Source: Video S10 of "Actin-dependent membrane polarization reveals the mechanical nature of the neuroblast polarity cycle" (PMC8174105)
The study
The authors film asymmetrically dividing neuroblasts (neural stem cells) in brain explants from third-instar Drosophila larvae, to learn how the plasma membrane behaves during division and how this relates to the polarity protein aPKC.

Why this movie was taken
It is the actin-disruption experiment. The explant is treated during imaging with latrunculin A (LatA, 50 µM, 0.5% DMSO), which depolymerises actin; a label marks the addition. Left panel: GFP-aPKC (grey), the polarity protein. Middle: mCherry-PH (grey), a membrane marker that binds PI(4,5)P2, driven by worniu-GAL4 in the neuroblast lineage, so progeny cells can also be marked. Right: merge, aPKC green, membrane magenta. Spinning-disk confocal stacks (0.5 µm steps) were taken every 20 s; the view is probably a maximum intensity projection. The clock (min:s) runs from -11:00 to 20:20; what its zero marks is not certain. No scale bar is visible.

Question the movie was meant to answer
How do the distributions of aPKC and of the membrane marker in the neuroblast behave over time, before and after LatA is added?

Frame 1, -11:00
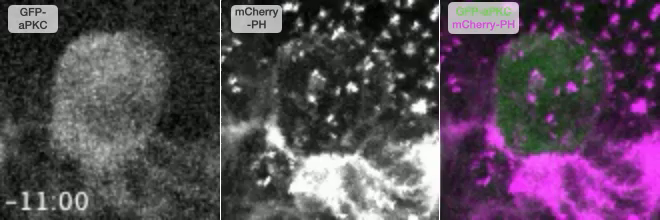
The large round cell is a neuroblast, a neural stem cell that divides asymmetrically. From other work, aPKC moves in mitosis from the cytoplasm to the apical membrane with Par-6 and gathers into a cap. There it phosphorylates fate determinants such as Miranda and Numb, driving them off the apical cortex so that they are inherited by the small basal daughter, the ganglion mother cell. Beneath the membrane lies an actomyosin cortex whose flows are thought to help gather aPKC. Depolymerising actin with LatA asks whether the membrane and aPKC need that cortex to become polarised and stay so.

No drug label is shown yet, and the neuroblast looks unpolarised: GFP-aPKC is spread through the whole cell body with no cap or bright rim, which fits interphase or very early mitosis, though a projection could hide a weak membrane pool. The PH marker outlines the neuroblast only faintly, with a few brighter patches over it, so its PI(4,5)P2 membrane shows no obvious polar enrichment. The far brighter mass against one side is probably its earlier progeny, which inherited the marker. New daughters usually bud toward such a cluster, so I expect the apical pole on the opposite side. The scattered puncta, many outside the cell, are of uncertain origin.

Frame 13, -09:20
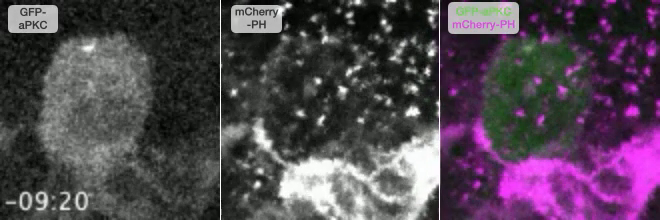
The neuroblast is probably starting to load aPKC onto its apical membrane while its nucleus is still intact. A small bright focus of GFP-aPKC appears at the cell edge opposite the progeny cluster, faint by -10:40 and distinct from about -10:20, and it stays there through -9:20, so it is more than flicker. Its position supports the earlier guess about the apical pole. From other work, aPKC first reaches the apical membrane in early prophase as separate foci, which grow into patches that cortical flow later gathers into a cap (PMC6524966). One focus is not yet a cap: most aPKC is still cytoplasmic, and a vesicle or an accumulation unrelated to polarity remains possible. A broad dimmer zone in the cell's middle, by about -9:20 at roughly two thirds of the brightness of the cytoplasm beside it, is most likely the nucleus, which excludes aPKC until its envelope breaks down. With the first focus, that fits early prophase.

The PH-marked membrane shows no strong matching enrichment at this pole, so any polarisation of the membrane is not yet detectable here. LatA is still not marked, so this happens with actin intact.

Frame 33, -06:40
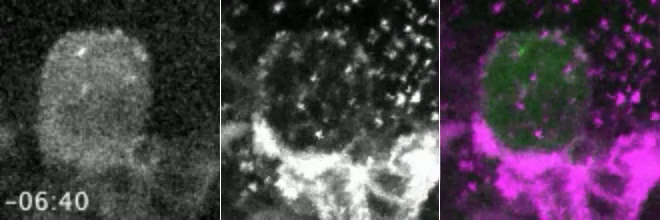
The neuroblast is in early prophase, adding aPKC foci one by one while its nucleus stays closed, and it has not built a cap in nearly three minutes. The first GFP-aPKC focus fades at about -08:40 to -08:20, and another lights up slightly to one side of it and, after dimming at -07:40, persists. A second spot sits nearer the cell's middle from about -09:00, a third appears on the opposite shoulder by about -08:00, and by -07:00 to -06:40 weaker ones dot the apical rim. They are probably new membrane patches of the kind that flow later gathers, but most aPKC remains cytoplasmic. The dark, aPKC-free nucleus lies on the basal side of these spots and is still distinct at -06:40.

The PH-marked membrane now appears slightly more distinct and patchy around the apical end and shoulders. This could be local folds or protrusions, which stack more membrane into one spot, rather than extra PI(4,5)P2; it is too modest to call polarisation.

From -08:40, a thin, curled aPKC strand shows where the neuroblast meets its progeny, and by about -07:20 it closes into a small ring roughly a quarter of the neuroblast's width. That favours the edge of a small neighbouring cell or process over polarity in this neuroblast. LatA is still unmarked.

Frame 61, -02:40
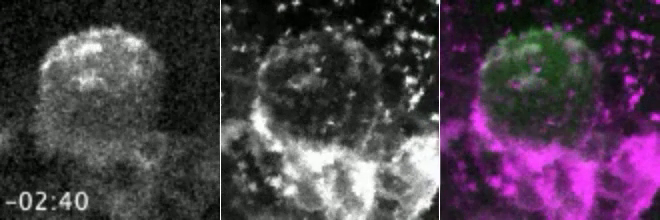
The neuroblast is now polarising in late prophase: aPKC is accumulating across the apical half of the membrane, supporting the reading of the first foci as early patches. The apical patch broadens by -05:20, the spot nearer the cell's middle becomes a distinct patch from about -06:00 to -05:40, and aPKC then brightens along both shoulders and the apical rim. By -02:40 the patches are larger but have not merged into one tight cap. The cytoplasm beside the nucleus dims by a quarter or less over the same minutes, so recruitment from the cytoplasm probably dominates; the aPKC patches do not yet sweep clearly toward the pole. Much of the dark zone in the basal half is the nucleus, whose contrast deepens to about half the brightness of the surrounding cytoplasm, so the envelope is still intact.

The membrane is changing too. From about -04:00, PH-marked streaks appear where the aPKC patches lie, and are clear by -02:40. Local folds or protrusions could raise both signals by packing in more membrane; PI(4,5)P2 enrichment is also possible, and these images cannot separate them.

The cell also becomes rounder and roughly a tenth wider, consistent with mitotic rounding. LatA is still unmarked, so all this occurs with actin presumably intact.

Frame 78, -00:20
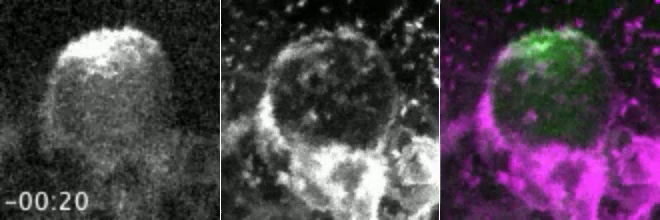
The neuroblast assembles its apical aPKC cap and, at the end of this interval, breaks down its nuclear envelope. The aPKC-free nucleus stays dark until -00:40, then fills by -00:20, the usual sign of breakdown, about ten minutes after the first focus. aPKC meanwhile moves from scattered patches to a nearly continuous domain: it intensifies at the apical shoulder and rim, and between about -01:40 and -01:00 the patch nearer the cell's middle loses its separate outline as it draws toward the pole and aPKC fills the gap. In other work, actin-dependent flow toward the apical pole starts about 90 s before breakdown (PMC6524966), which fits this timing. Continued recruitment from the cytoplasm probably contributes too, since the aPKC shift is small.

The PH-marked membrane shows the flow more clearly. From about -03:00, small PH structures over the middle of the neuroblast travel apically by roughly a seventh of its width, while marks outside the cell do not move that way. The patches beside the aPKC become more diffuse as the apical rim and shoulder sharpen. aPKC gains far more than PH does at the cap, so local membrane folding alone is unlikely to explain it.

The sample shifts sideways at -00:20, which makes that frame's small shape changes less certain. LatA is still unmarked, so this cap is the baseline for the drug.

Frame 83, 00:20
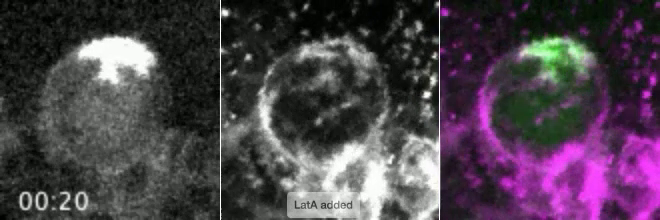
The neuroblast narrows its apical aPKC cap as it enters prometaphase, just as LatA goes in. The former nuclear area is now brighter than the cytoplasm beside it, so the envelope has opened, and the aPKC gathered there probably marks the forming spindle region. By 00:00, when the drug label begins to appear, aPKC has left much of one shoulder and filled a bright, dense cap at the pole; by 00:20 the cap is slightly narrower still, with a ragged, lobed lower margin. Clearing of the flank while the pole stays bright fits actin-driven flow gathering aPKC. The label suggests that clock zero marks the drug's addition, although envelope breakdown falls within about half a minute of it.

The PH-marked membrane gathers into streaks at the apical end by 00:00, probably surface folds drawn along by cortical flow. By 00:20 an oblique streak crosses the cell's middle and PH structures there have begun to slip basally, the opposite of their earlier course. LatA may already be loosening the cortex. However, the sample jumped sideways at -00:20 and the apex dropped by 00:00, probably through handling at the drug addition, so a tilt or focus change could account for part of both the sudden narrowing and the first slip.

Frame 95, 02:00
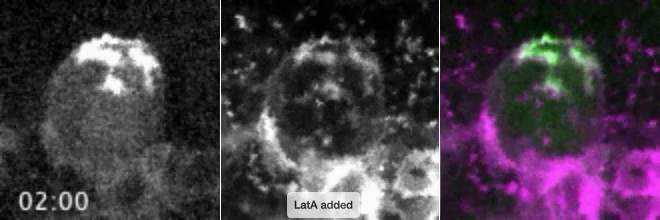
The neuroblast stops gathering its cap, and aPKC and membrane structures slip back toward the base, the first likely sign of LatA action. Gaps open in the aPKC cap by about 01:00, and the lobe on its lower margin pinches off as an island between 01:20 and 02:00. The island moves basally while the main apical patch stays where it is, and an arm of aPKC reaches down one shoulder. An untreated cap would be expected to be still tightening about two minutes after envelope breakdown (PMC6524966), so this reversal fits loss of the cortical actin flow and tension that pulled the patches together. aPKC remains bright on the patches with no rise in the cytoplasm, so its attachment to the membrane seems to outlast its tight packing.

The PH-marked membrane recoils too: the oblique streak breaks into puncta from 00:40, which slide basally over the cell's middle by a tenth to a third of its width, and the outline fades along much of the apical half and one flank. Actin-supported folds are probably relaxing or collapsing. Marks outside the neuroblast and the progeny shift the same way, so tissue relaxation or tilt contributes. A simple rotation of the cell does not explain the parting of the island from a stationary main patch. The cell stays round.

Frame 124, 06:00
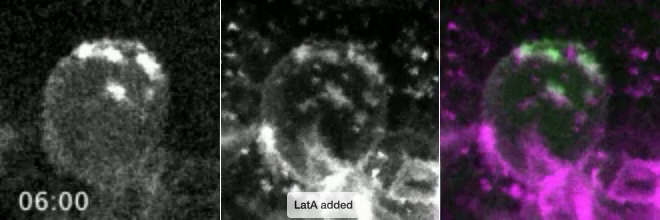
The neuroblast's aPKC patches stop travelling, but a looser pool of aPKC spreads along its membrane. The island eases a little further from the cap and then nearly stops, instead of being drawn back. The shoulder arm shrinks into separate spots, and by 06:00 the cap is a broken row of patches along the apical rim. Meanwhile a thin aPKC rim emerges down one flank and past the equator: on the upper flank it rises from about 1.2 to about 2 times the cytoplasm. The patches lose roughly 40% of their signal and the cytoplasm also dims. Bleaching contributes to those losses but cannot create a brighter rim, so some aPKC has probably moved from patches or cytoplasm onto the lateral membrane. In other LatA-treated neuroblasts, patches likewise stop moving while aPKC outside patches spreads basally (PMC6524966), so actin seems to confine the loose pool as well as gather the patches.

The PH-marked membrane keeps a thin, continuous outline, so the fading I described earlier was probably partly tilt or focus rather than membrane loss. Its remaining apical patches barely move, and a streak persists at the aPKC island, suggesting both mark the same leftover membrane structure. The cell becomes about a tenth wider and smoother, perhaps through loss of cortical tension. No furrow is visible.

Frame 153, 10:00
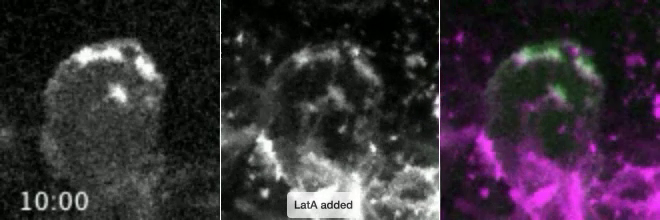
The neuroblast keeps its aPKC patches in the same fragmented arrangement while the loose aPKC pool on its flank reaches its peak and starts to leave. The apical patches, the gap between them and the isolated island barely move over these four minutes, so the patches neither coalesce nor spread. The thin aPKC rim along one flank brightens to more than twice the cytoplasm by about 08:00 to 09:00, running past the equator, then weakens by 10:00. The neuroblast thus holds two pools: clustered aPKC that stays in place without flow, and a weaker pool that is not held apically once actin is lost. The PH-marked streak stays with the island, as expected if both sit on one stable membrane structure.

The cell's shape changes too: it narrows slightly and loses its smooth roundness, with one flank flattening by about 08:40 to 10:00. A softened cortex yielding to its neighbours is likely, though anaphase elongation or drift is possible. No furrow appears about ten minutes after envelope breakdown. LatA blocks the actin ring, so missing cytokinesis is expected, but no chromosome marker shows whether anaphase has begun. The PH-marked progeny margins also rearrange, perhaps because LatA softens those cells too.

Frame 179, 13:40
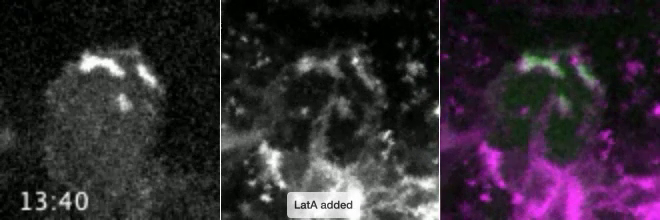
The neuroblast still holds aPKC in separate apical patches almost 14 minutes after LatA, but its loose membrane pool returns to the cytoplasm. The aPKC rim on the flank, still nearly twice the cytoplasm at 10:00, is almost gone by 13:00, while the cytoplasm brightens by roughly a fifth even as the marker bleaches. Release from the membrane therefore explains the change better than bleaching. In dividing neuroblasts aPKC leaves the cortex at the end of mitosis (PMC6524966), so the cell may be leaving mitosis, though no stage marker confirms it. The two main patches stay bright and separated by the same gap, with slight reshaping, as they shift a little basally together with the apex and partly with the neighbouring tissue. The isolated island shrinks and dims, mostly after about 11:00. aPKC probably persists longest where it is densest.

The PH-marked membrane changes more. A faint strand becomes a distinct band by 12:20 to 13:40, running from the progeny side up to the aPKC island. It may be a fold in the slackened neuroblast surface, or a progeny edge or process spreading over it. It runs roughly along the apical–basal axis, so it does not resemble a normal cleavage furrow. The apical end becomes more angular, consistent with continued loss of cortical support; the weaker outline could be bleaching.

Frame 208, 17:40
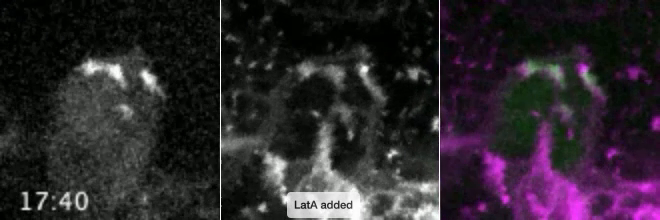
The neuroblast keeps its apical aPKC patches without transport, while they slowly feed the cytoplasm. Nearly 18 minutes after LatA, the two main patches and the gap between them keep their arrangement, but each loses about a third of its signal and the isolated island becomes faint. The cytoplasm brightens by about another fifth despite bleaching, so release probably accounts for part of the loss. The flank rim is no longer distinct, so the membrane aPKC that remains is mainly in the patches.

The clearest change is in the membrane. The PH-marked band thickens and brightens from its base in the progeny cluster upward, becoming a straight column by about 15:40 to 17:40, while its thin link to the aPKC island weakens. Growth from the more strongly marked progeny favours a daughter-cell process or edge pushed over the neuroblast over my alternative of a neuroblast fold, though a fold gathering more membrane remains possible. Long membrane strands rising from the progeny border also occur in the authors' movies without this drug, so the column need not be a LatA effect. Cytoplasmic aPKC continues across it with no dark partition, so the band is probably not dividing the cell.

The neuroblast also narrows, one flank moving inward, probably as its softened cortex yields to its surroundings; drift may contribute. No transverse furrow appears.

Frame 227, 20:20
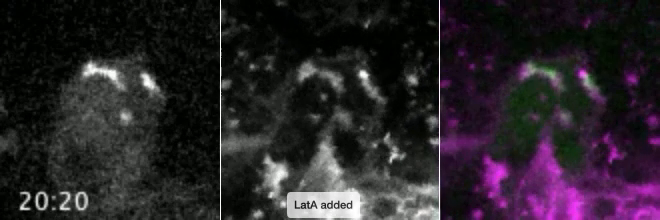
The neuroblast ends the movie still carrying apical aPKC patches but unable to rebuild its cap. More than 20 minutes after LatA, the two main patches keep the gap between them, and the isolated island shrinks to a compact spot without being drawn back. The rest of the visible aPKC is cytoplasmic, brighter in the apical half than in the basal half; re-formed nuclei excluding aPKC, or differences in cell thickness, could cause this. Actin therefore seems to be needed for gathering aPKC more than for holding clustered aPKC at the membrane. Matching PH-marked patches persist at the apical end, so that membrane remains patterned but no longer flows.

The PH-marked column stops advancing: after reaching toward the island around 18:20, it shortens and broadens into a wedge based in the progeny cluster. A progeny edge or process slumping back fits this better than an ingressing cleavage membrane, though a relaxing neuroblast fold remains possible. Bright PH structures beside the cell still change shape between frames, so membrane nearby is not frozen.

No transverse furrow has appeared in the 20 minutes since envelope breakdown. With aPKC back in the cytoplasm, mitotic exit without cytokinesis is likely, as LatA causes in cultured neuroblasts (PMC5783611), but without a chromosome marker a delayed mitosis is not excluded.

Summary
In mitosis, the neuroblast recruits aPKC from the cytoplasm to its apical membrane, where from other work it drives fate determinants toward the basal daughter. Here aPKC was diffuse at -11:00, with a first focus opposite the progeny from about -10:20. Patches spread over the apical half by -02:40. From about -03:00 PH-marked structures swept apically, and the aPKC patches merged into a polar cap by 00:00 to 00:20. The aPKC-free nucleus filled at about -00:20, marking nuclear envelope breakdown.

The LatA label appears at 00:00. Within about two minutes the apical movement reversed: PH structures slid basally and the cap broke up, leaving an island by 02:00. The pieces then kept their arrangement to 20:20, slowly dimming, while the island shrank to a spot. PH-marked patches stayed with them. A weaker aPKC pool behaved differently: it spread along one flank past the equator from about 04:00, peaked at 08:00 to 09:00, and returned to the cytoplasm by about 13:00. No transverse furrow formed. The simplest reading is that cortical actin gathers aPKC and patterned membrane and confines loosely bound aPKC, while clustered aPKC stays attached without it.

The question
The movie answers partly. Before LatA, aPKC goes from diffuse (-11:00) to apical patches (-02:40) to a compact cap (00:20), and the PH-marked membrane acquires apical streaks and moves toward the pole with it. After LatA, aPKC fragments (02:00) and its patches neither coalesce nor spread basally (10:00, 20:20), but a thin aPKC rim extends down one flank (06:00 to 10:00) before fading; the apical membrane patches stop flowing too. This agrees with published LatA experiments, in which patches stop moving and aPKC outside patches spreads basally (PMC6524966). A sample shift just before the label, tissue movement during the recoil, bleaching, a single cell, no solvent control and no chromosome marker limit the causal claim. Nuclear filling dates envelope breakdown, but anaphase and mitotic exit are not reported. PH enrichment cannot be separated from folding.

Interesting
1. aPKC fragments remain paired with PH-marked patches (10:00, 20:20). They may share a stable structure, such as residual folds, or a PI(4,5)P2-rich domain. The pairing is fairly sure, its cause unknown. A second, lipid-independent membrane marker, or electron microscopy, would separate folding from lipid enrichment.

2. aPKC splits into two pools after LatA: patches that stay and a flank rim that spreads, then leaves as the cytoplasm brightens (06:00 to 13:00). Clustering by the Par complex may retain the patches, while the loose pool diffuses and is released, perhaps at mitotic exit. The rim's rise and fall are clear on one flank; the mechanism is a guess. Photobleaching recovery of patch and rim, clustering-defective Par mutants, and a chromosome marker would test it.

3. A PH-marked column rises from the progeny side after about 12:20, then broadens into a wedge by 20:20. Daughter cells may push or slump over a softened neuroblast, which would suggest that cortical tension normally resists them. The change is clear, but its owner is uncertain; a neuroblast fold is possible, and similar strands occur in the authors' movies without LatA. Labelling neuroblast and progeny membranes separately, with three-dimensional views, would decide.

